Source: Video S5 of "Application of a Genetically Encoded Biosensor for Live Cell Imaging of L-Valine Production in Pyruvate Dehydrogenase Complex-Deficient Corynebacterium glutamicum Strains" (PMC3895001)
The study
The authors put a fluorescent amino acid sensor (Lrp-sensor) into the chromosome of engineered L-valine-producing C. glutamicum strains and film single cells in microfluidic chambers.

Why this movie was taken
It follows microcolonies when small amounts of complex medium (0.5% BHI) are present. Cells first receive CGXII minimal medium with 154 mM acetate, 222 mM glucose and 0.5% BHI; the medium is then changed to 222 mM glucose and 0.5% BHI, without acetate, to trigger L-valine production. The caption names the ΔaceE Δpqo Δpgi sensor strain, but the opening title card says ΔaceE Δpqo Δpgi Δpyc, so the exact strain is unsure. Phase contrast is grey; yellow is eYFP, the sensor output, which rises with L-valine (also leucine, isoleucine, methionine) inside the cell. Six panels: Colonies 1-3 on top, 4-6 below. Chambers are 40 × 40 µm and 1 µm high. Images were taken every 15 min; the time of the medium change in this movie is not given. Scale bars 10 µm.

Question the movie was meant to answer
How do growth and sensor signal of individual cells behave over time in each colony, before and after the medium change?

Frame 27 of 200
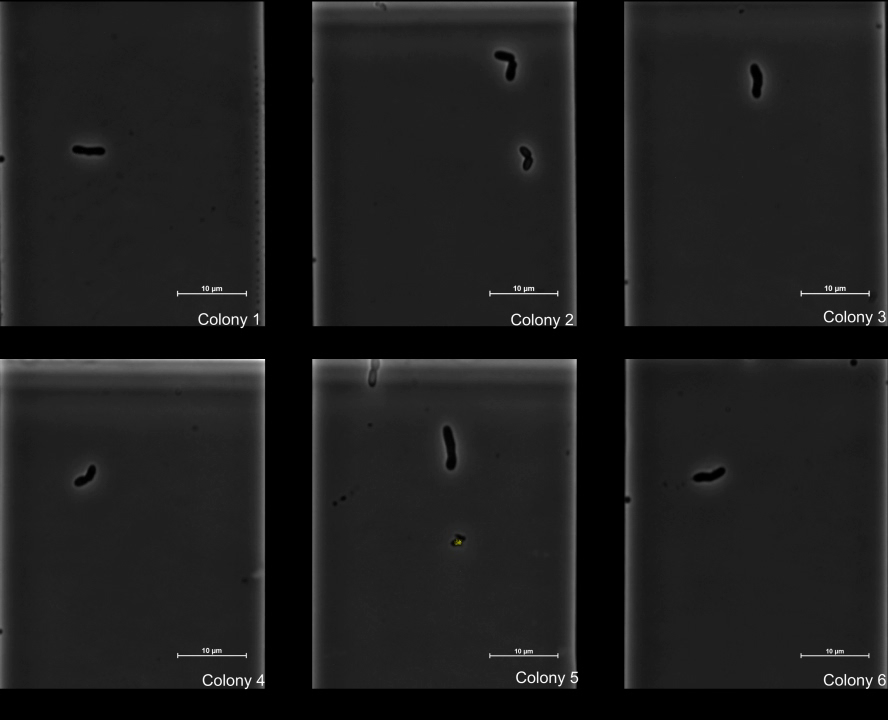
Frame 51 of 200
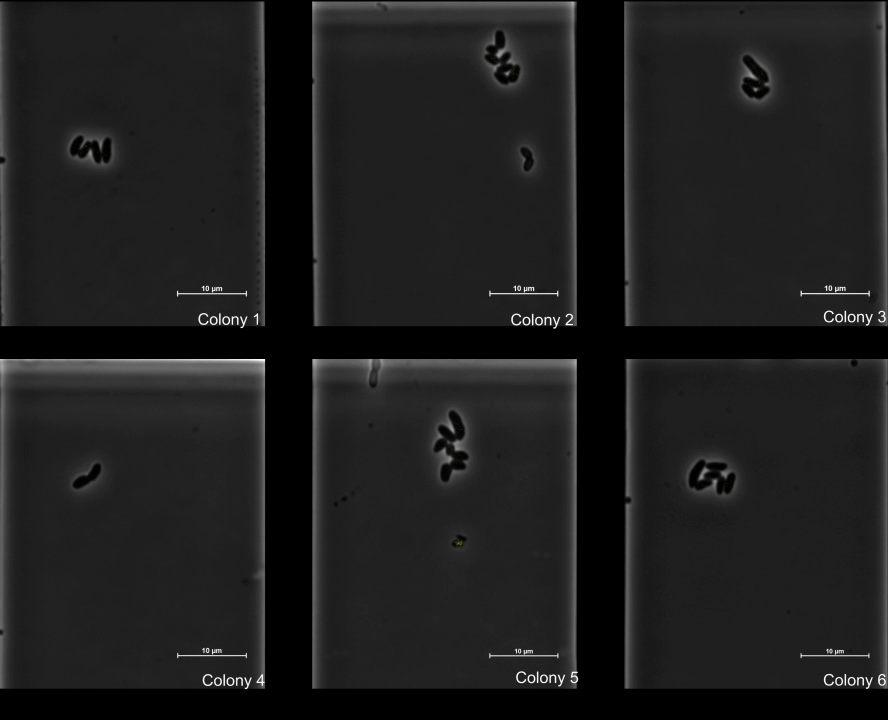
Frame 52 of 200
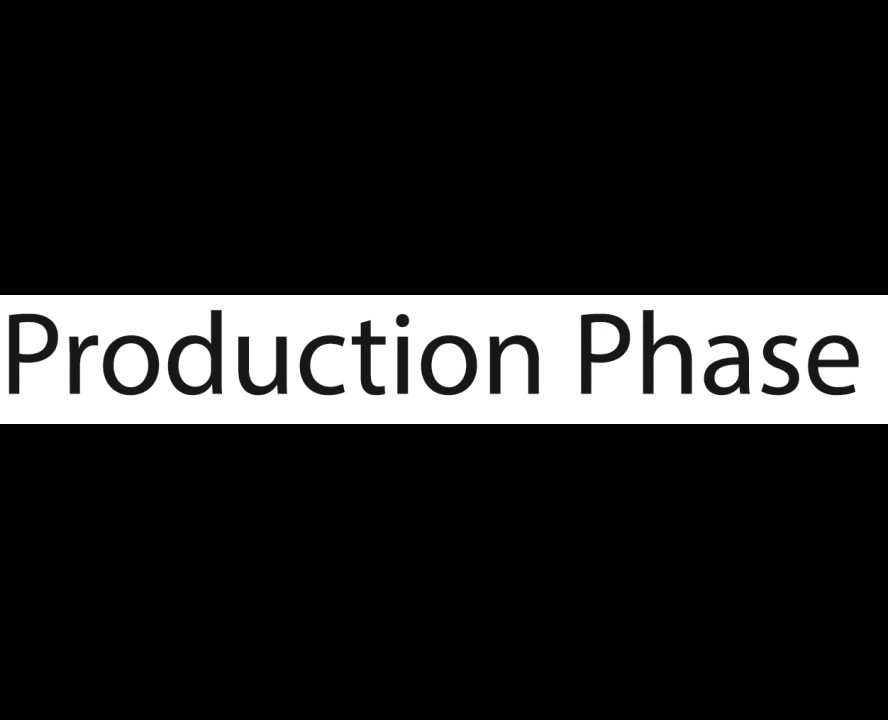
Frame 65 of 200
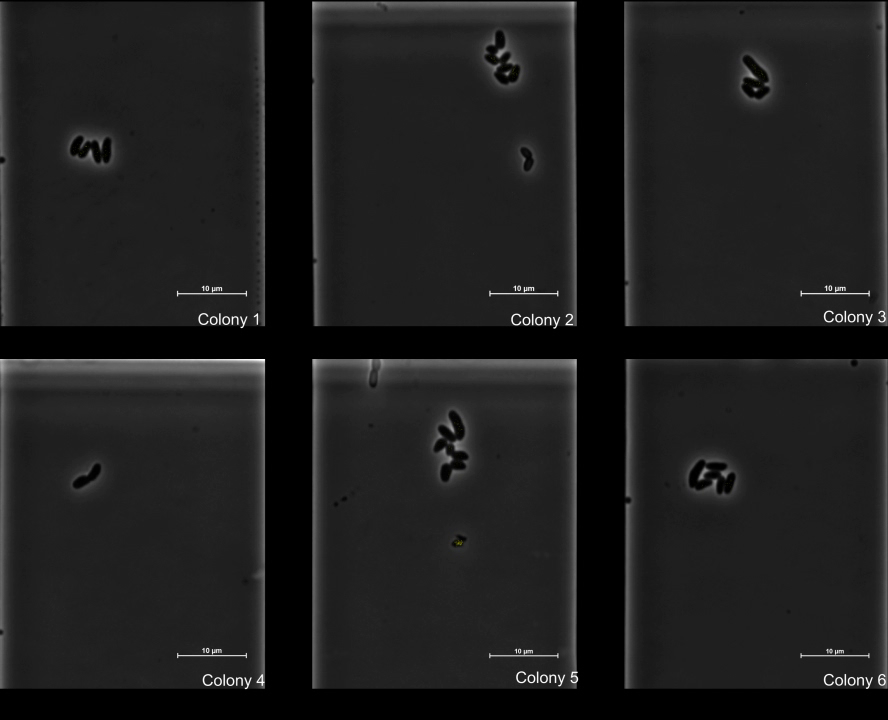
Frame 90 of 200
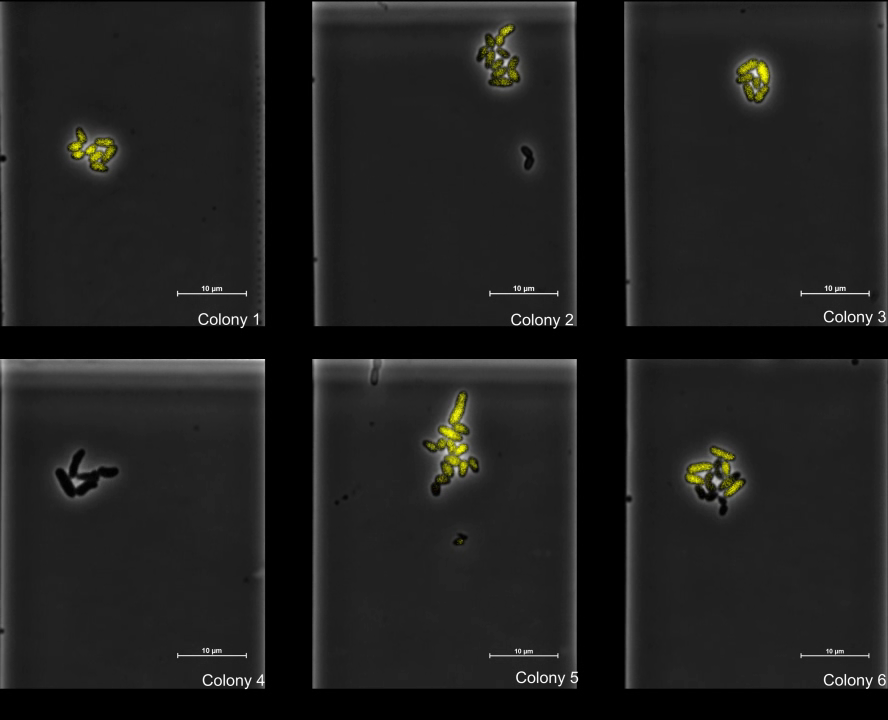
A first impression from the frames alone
The founder that barely grew with acetate becomes the fastest-growing lineage once acetate is removed. Seen: through the growth phase colony 4's kinked pair only lengthens slightly while other founders reach about four to seven cells. After the card the ranking reverses. Colony 4 divides by about frame 80, has about five cells at 90 and more than 40 at 116, and stays dark except for a few inner cells from about 109. The five colonies that had grown on acetate brighten. Expected from known physiology: a cell lacking the pyruvate dehydrogenase complex should lose growth when acetate goes. Inference: the pre-shift lag may mark a state already adapted to BHI nutrients rather than acetate. Alternatives are sensitivity to acetate, a chance late wake-up, or a suppressor or contaminant that does not need acetate. Its later sensor induction argues against a contaminant. This is one founder, so the link between lag and escape could be coincidence.

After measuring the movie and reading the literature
A late-waking founder outgrows its neighbours
One slow-starting bacterial pair (1 of 6 colonies) became the fastest-growing colony while long staying non-producing, but by the paper's own clock it was speeding up before acetate was removed, so the movie does not show that losing acetate released it.

The decisive test, an acetate-kept control across many founders, is absent from these movies. What follows rests on one founder that lagged and woke.

Colony 4 does reverse its rank (1 of 6 colonies). Over the 180 min before the "Production Phase" card its founder pair enlarged 1.37-fold, the other founders 1.7- to 3.0-fold. From frame 51 to 115 it enlarged 12-fold against 1.8- to 3.4-fold. It stayed dark until about frame 104; a few interior cells then lit up and most of the colony followed. Three thresholds agree and divisions are visible.

That the lag marks a state favoured when acetate goes is not supported. The card is an uncertain time mark: frames 51 and 65 are the same picture, putting the card at 180 min, whereas Figure S1, which shows Colonies 1 and 5 of this movie, gives the change as 240 min. By eye its 240 min panel matches frame 73. On that clock Colony 4 rose from 0.08 per h (0-120 min) to 0.17 (120-180) and 0.27 (180-240), the fastest of six colonies in that last hour.

Measurements that go the other way: the fitted breakpoint, 195-217 min, follows the card by 15-40 min; Colony 4's highest rates (0.41-0.42) come after 240 min; the other colonies slow from about 100-165 min, as if the medium had changed earlier. A contribution of acetate loss therefore stays possible.

Lag does not rank escape. Dark growing clones arise in 3 of 6 colonies: the slowest before the change and the two fastest. The second non-growing founder, in Colony 2, never grew, though it may be dead. Four other movies hold one colony each and cannot test the link; in Video S4 the escaping cells come from a growing lineage.

The likeliest account is a late wake-up, independent of acetate, into the continuing-grower state reported for about half of BHI-fed colonies. The plateau doubling of about 99 min is close to the paper's 105±21 min (n=5, ΔaceE). Colony 5's dark clone measured slower, 0.23 per h, with a poor mask, so agreement within this movie is not shown. Chance, BHI use, mutation and plasmid loss are all untested.

The paper reports the split and mentions dormant cells that resume growth; I found no analysis of Colony 4. What is left as new is one example. If Colony 4-type founders take off equally with acetate kept, the acetate link is gone.

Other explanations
1. Lag marks a BHI-adapted or acetate-independent state that predicts escape (about 12%). For: the whole C4 colony escapes. Against: 1 founder; C5/C6 escape after fast growth; the C2 lone cell does not.
2. Acetate holds C4 back and its removal releases it (about 13%). For: low early rate, largest rates after the change, breakpoint after the card, and other colonies slowing early as if acetate had already fallen. Against: rate rising before 240 min on the published clock, and before 180 min (0.17 per h).
3. Suppressor mutation or plasmid loss (about 12%). For: whole-colony growth from the outset; loss of pJC4-ilvBNCE-crimson could lower valine, and no Crimson channel is shown. Against: most of the colony later becomes sensor-positive; growers arise in 3 of 6 colonies.
4. Contaminant (about 1%). Against: corynebacterial snapping shape and later eYFP.
5. Artefact of threshold, drift, focus or splice (about 2%). Three thresholds agree; C4 shifts are about 1 px or less; divisions are visible.

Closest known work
Nearest: PMC3895001 (source; passages, Fig. 5 and File S1 opened). Same: growth/production split, continuing dark growers, delayed switching. Left over: only the one lagging founder whose colony escaped.
PMC4299493 (passages opened): E. coli splits into growing and non-growing cells after glucose-to-gluconeogenic shifts without suppressor mutation; no lagging founder before the shift.
PMC4822139 (passages opened): E. coli resumption from stationary phase is heterogeneous and history-dependent; no acetate loss or rank reversal.
PMC11773413 (passages opened): E. coli growth history in low nutrient determines regrowth; an upshift after starvation.
PMC12642563 and PMC13622002 (search abstracts only): yeast arrester and recoverer states.

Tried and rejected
Missing images at the card: rejected, frames 51 and 65 are the same picture. Threshold artefact: rejected. Pre-change slowness predicting escape: 3 of 6 colonies escape, being the slowest and the two fastest. Acetate removal as trigger: weakened by the S1 clock but not ruled out, because the clock match is by eye and the card is at 180 min. C5 dark-clone rate (0.23 per h) is a poor measure: the mask includes dark rims of bright cells. Skeleton length failed on the kinked pair; area was used. Seven literature searches gave no C. glutamicum report of a lagging founder escaping in this way; absence from these searches is weak evidence.

